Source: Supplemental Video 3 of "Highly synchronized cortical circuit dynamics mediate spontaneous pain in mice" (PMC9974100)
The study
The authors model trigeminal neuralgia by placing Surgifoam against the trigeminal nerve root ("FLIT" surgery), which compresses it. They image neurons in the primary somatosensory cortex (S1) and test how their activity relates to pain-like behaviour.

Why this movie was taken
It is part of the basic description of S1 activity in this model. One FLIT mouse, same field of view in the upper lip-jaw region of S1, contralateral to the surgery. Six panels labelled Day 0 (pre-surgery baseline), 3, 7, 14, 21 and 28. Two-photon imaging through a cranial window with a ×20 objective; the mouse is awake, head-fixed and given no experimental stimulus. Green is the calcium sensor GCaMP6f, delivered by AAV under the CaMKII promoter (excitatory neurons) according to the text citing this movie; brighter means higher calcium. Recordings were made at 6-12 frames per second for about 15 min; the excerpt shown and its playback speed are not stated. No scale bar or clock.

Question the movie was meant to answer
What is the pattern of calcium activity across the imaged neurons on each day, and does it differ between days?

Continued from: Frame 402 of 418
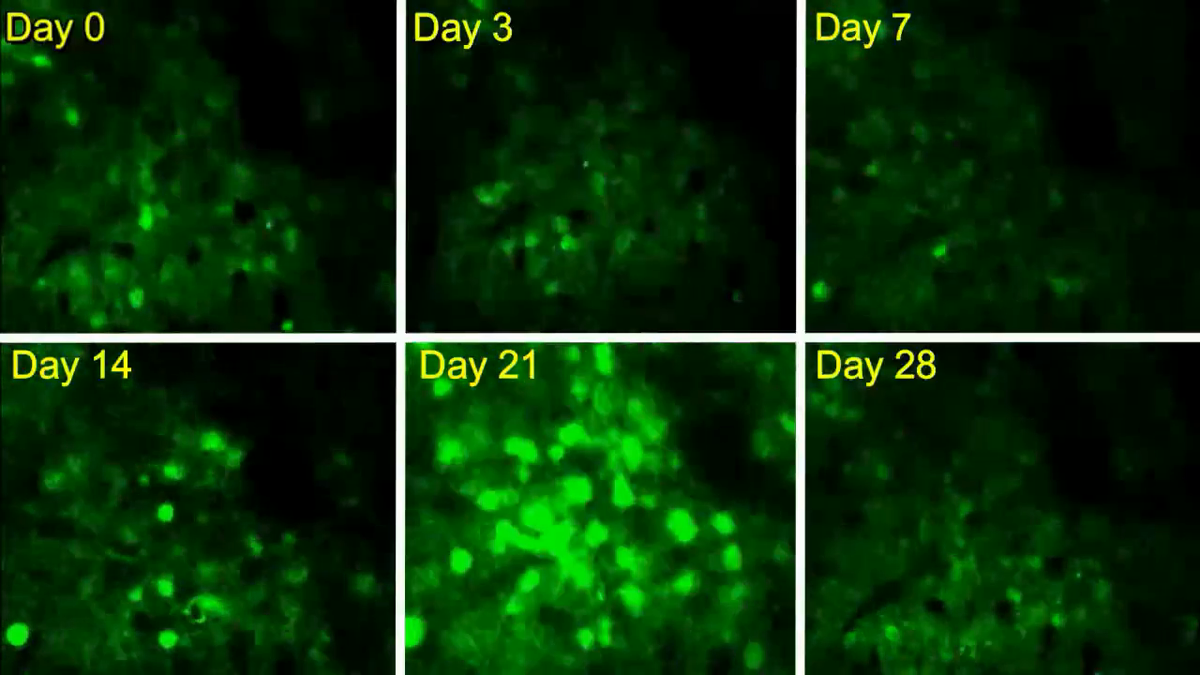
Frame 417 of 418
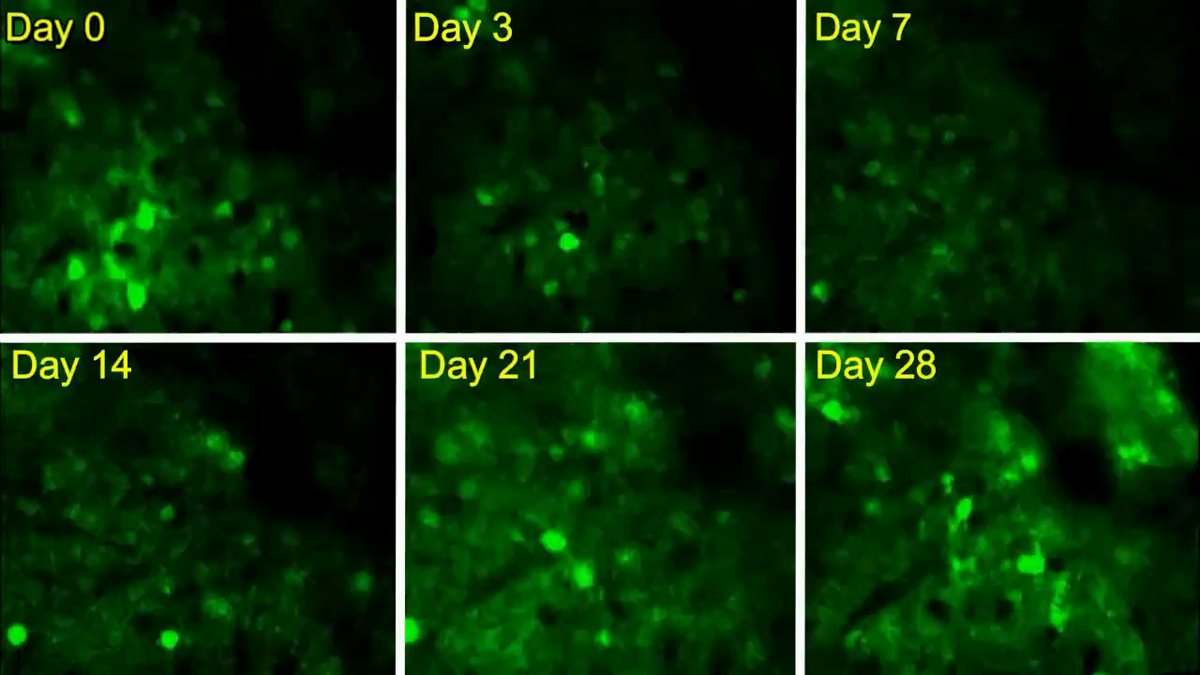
On Day 28 the quiet network starts another broad event as the excerpt nears its end. A few somata away from the vessel come first; then tissue across the vessel, the central column and a cluster below the vessel brighten together. The column soon dims while tissue across the vessel keeps brightening, so shared input probably reached both sides without yet igniting the near side.

Day 21 neurons recover gradually. The merged central cluster resolves into two somata, one with short processes that fade, so a few cells, not a whole assembly, outlast the burst, through slow calcium clearance or continued firing.

Day 0 shows a brief, weak rise reaching faintly across the vessel, then a local cluster fires with its neuropil. The baseline circuit thus has shared activity, but only post-surgery days showed mass bursts here: Day 0 never brightens strongly over more than about 4% of the field, whereas each later day exceeds 30%. That is consistent with amplification after compression, though unproven by one mouse and a chosen excerpt. Day 14 keeps two persistent somata, one Day 3 soma flares, and Day 7 is quiet.

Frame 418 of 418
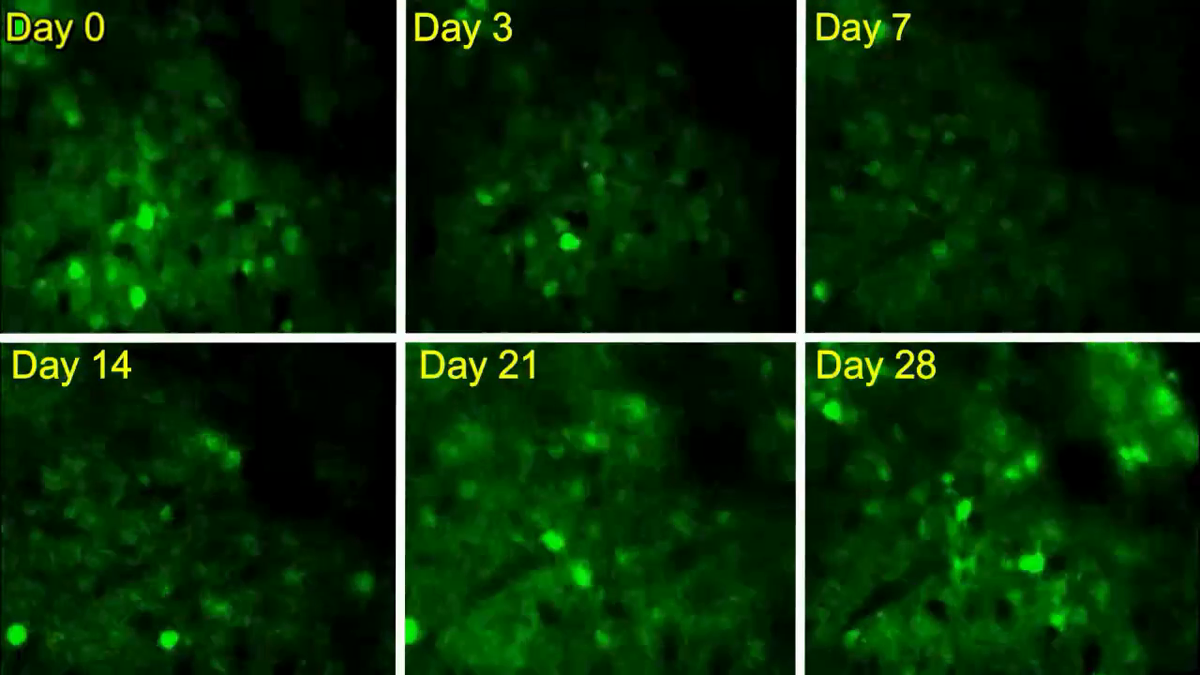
On Day 28 the two sides of the large vessel part company as the excerpt ends. In this single step the central column, the tissue beside the vessel and the cluster below it lose some of their diffuse signal, while the tissue across the vessel holds its glow and its separate somata grow brighter. On the near side the shared input has therefore probably weakened before local recurrence could reach threshold, as in the failed flares on other days. Across the vessel, cells seem to be going from shared input to spiking, so the movie stops too soon to say whether that side will ignite and spread. The brightest central somata barely change, consistent with continued firing or slow calcium clearance.

Day 0's cluster dims locally: one neighbouring soma drops out, leaving a few bright cells, while a weak diffuse glow rises slightly around them and ignites nothing. At baseline, too, local co-firing ends without recruiting the wider network. Days 3, 7, 14 and 21 do not visibly change beyond slight dimming or brightening, as expected over one frame.

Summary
Excitatory neurons in lip-jaw S1 receive trigeminal input through the thalamus and excite one another, while inhibition normally limits spread. GCaMP6f reports their firing as a slow calcium signal.

On Day 0 the cells fire singly or in small clusters, and local flares with weak shared rises die out (frames 129, 207, 294, 412–418). After surgery, quiet periods alternate with mass bursts: Day 3 once (234–250); Day 7 three times (138–152, 231–251, 337–353) plus a one-frame flash (369); Day 14 four times (73–86, 129–140, 270–305, 358–394, the last after a false start); Day 21 three times (89–119, 345–355, 370–407); Day 28 strongly once (214–243), plus weaker broad events (167–171, 187–188, 414–418). Day order cannot be read from playback, because the panels are separate recordings.

Neuropil often brightens before somata stand out, probably as shared synaptic input that recurrent excitation then amplifies; neuropil signal pools many dendrites and axons (PMC5519560), so local spiking also contributes. Some rises fail to ignite. Several bursts move between neighbouring groups, then break into separate somata that dim gradually. Inhibition, synaptic fatigue or lost drive could end them.

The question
Partly answered. In this excerpt, baseline activity is scattered or locally clustered, whereas every post-surgery day includes synchronous bursts between quiet periods. At most, Day 0 brightens strongly over about 4% of the field, against 32% on Day 3, 54% on Day 7, 79% on Day 14, 95% on Day 21 and 74% on Day 28. Dim sensor does not explain the difference, since Day 0's resting brightness is no lower than that of Days 3 and 7. Bursts recur most on Days 7, 14 and 21. Frames 61 and 418 show that post-surgery cortex can also look quiet.

The excerpt cannot establish burst rates, a time course or causation. It has one mouse, no sham panel, no clock (every sixth frame repeats), unknown selection and saturated bursts. Arousal, movement and changing sensor expression remain possible contributors; on Day 14 the focal plane slips just before a burst (126–129), which may be movement.

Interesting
1. Bursts start at two recurring sites. Vessel-side bursts (Day 7, 138 and 337; Day 14, 73 and 129) are short and involve both sides of the vessel together. Bursts that travel last longer and run either way: centre to vessel on Days 7 (231–250) and 14 (270–300), vessel outward on Days 14 (364–384), 21 (89–108, 384–400) and 28 (214–235). The directions are fairly certain; the mechanism, two-way horizontal excitation or sequential input, is not. Faster wide-field imaging with thalamic silencing would separate the two.

2. Shutdown mixes two patterns. In travelling bursts some early groups quiet first, then the remaining core stops jointly within a few frames, although its parts were recruited at different times (Day 14, 299 and 387; Day 21, 109–112 and 401). This suggests local fatigue or inhibition, followed by lost shared drive or widespread inhibition. My confidence is moderate, because saturation hides early decay. Imaging interneurons alongside excitatory cells, with unsaturated traces, would test it.

3. Broad neuropil rises sometimes fail (Day 14, 243; Day 21, 289–297) and sometimes ignite (Day 21, 345–348), suggesting a threshold that compression may lower. This is tentative. Some transgenic GCaMP6 lines show epileptiform cortical events (PMC5604087); viral GCaMP produced aberrant waves in hippocampus but not in neocortex (PMC11265795), so a sensor artefact is less likely here but not excluded. Sham mice with matched expression, local field recordings, behavioural video and graded optogenetic stimulation before and after surgery would test it.

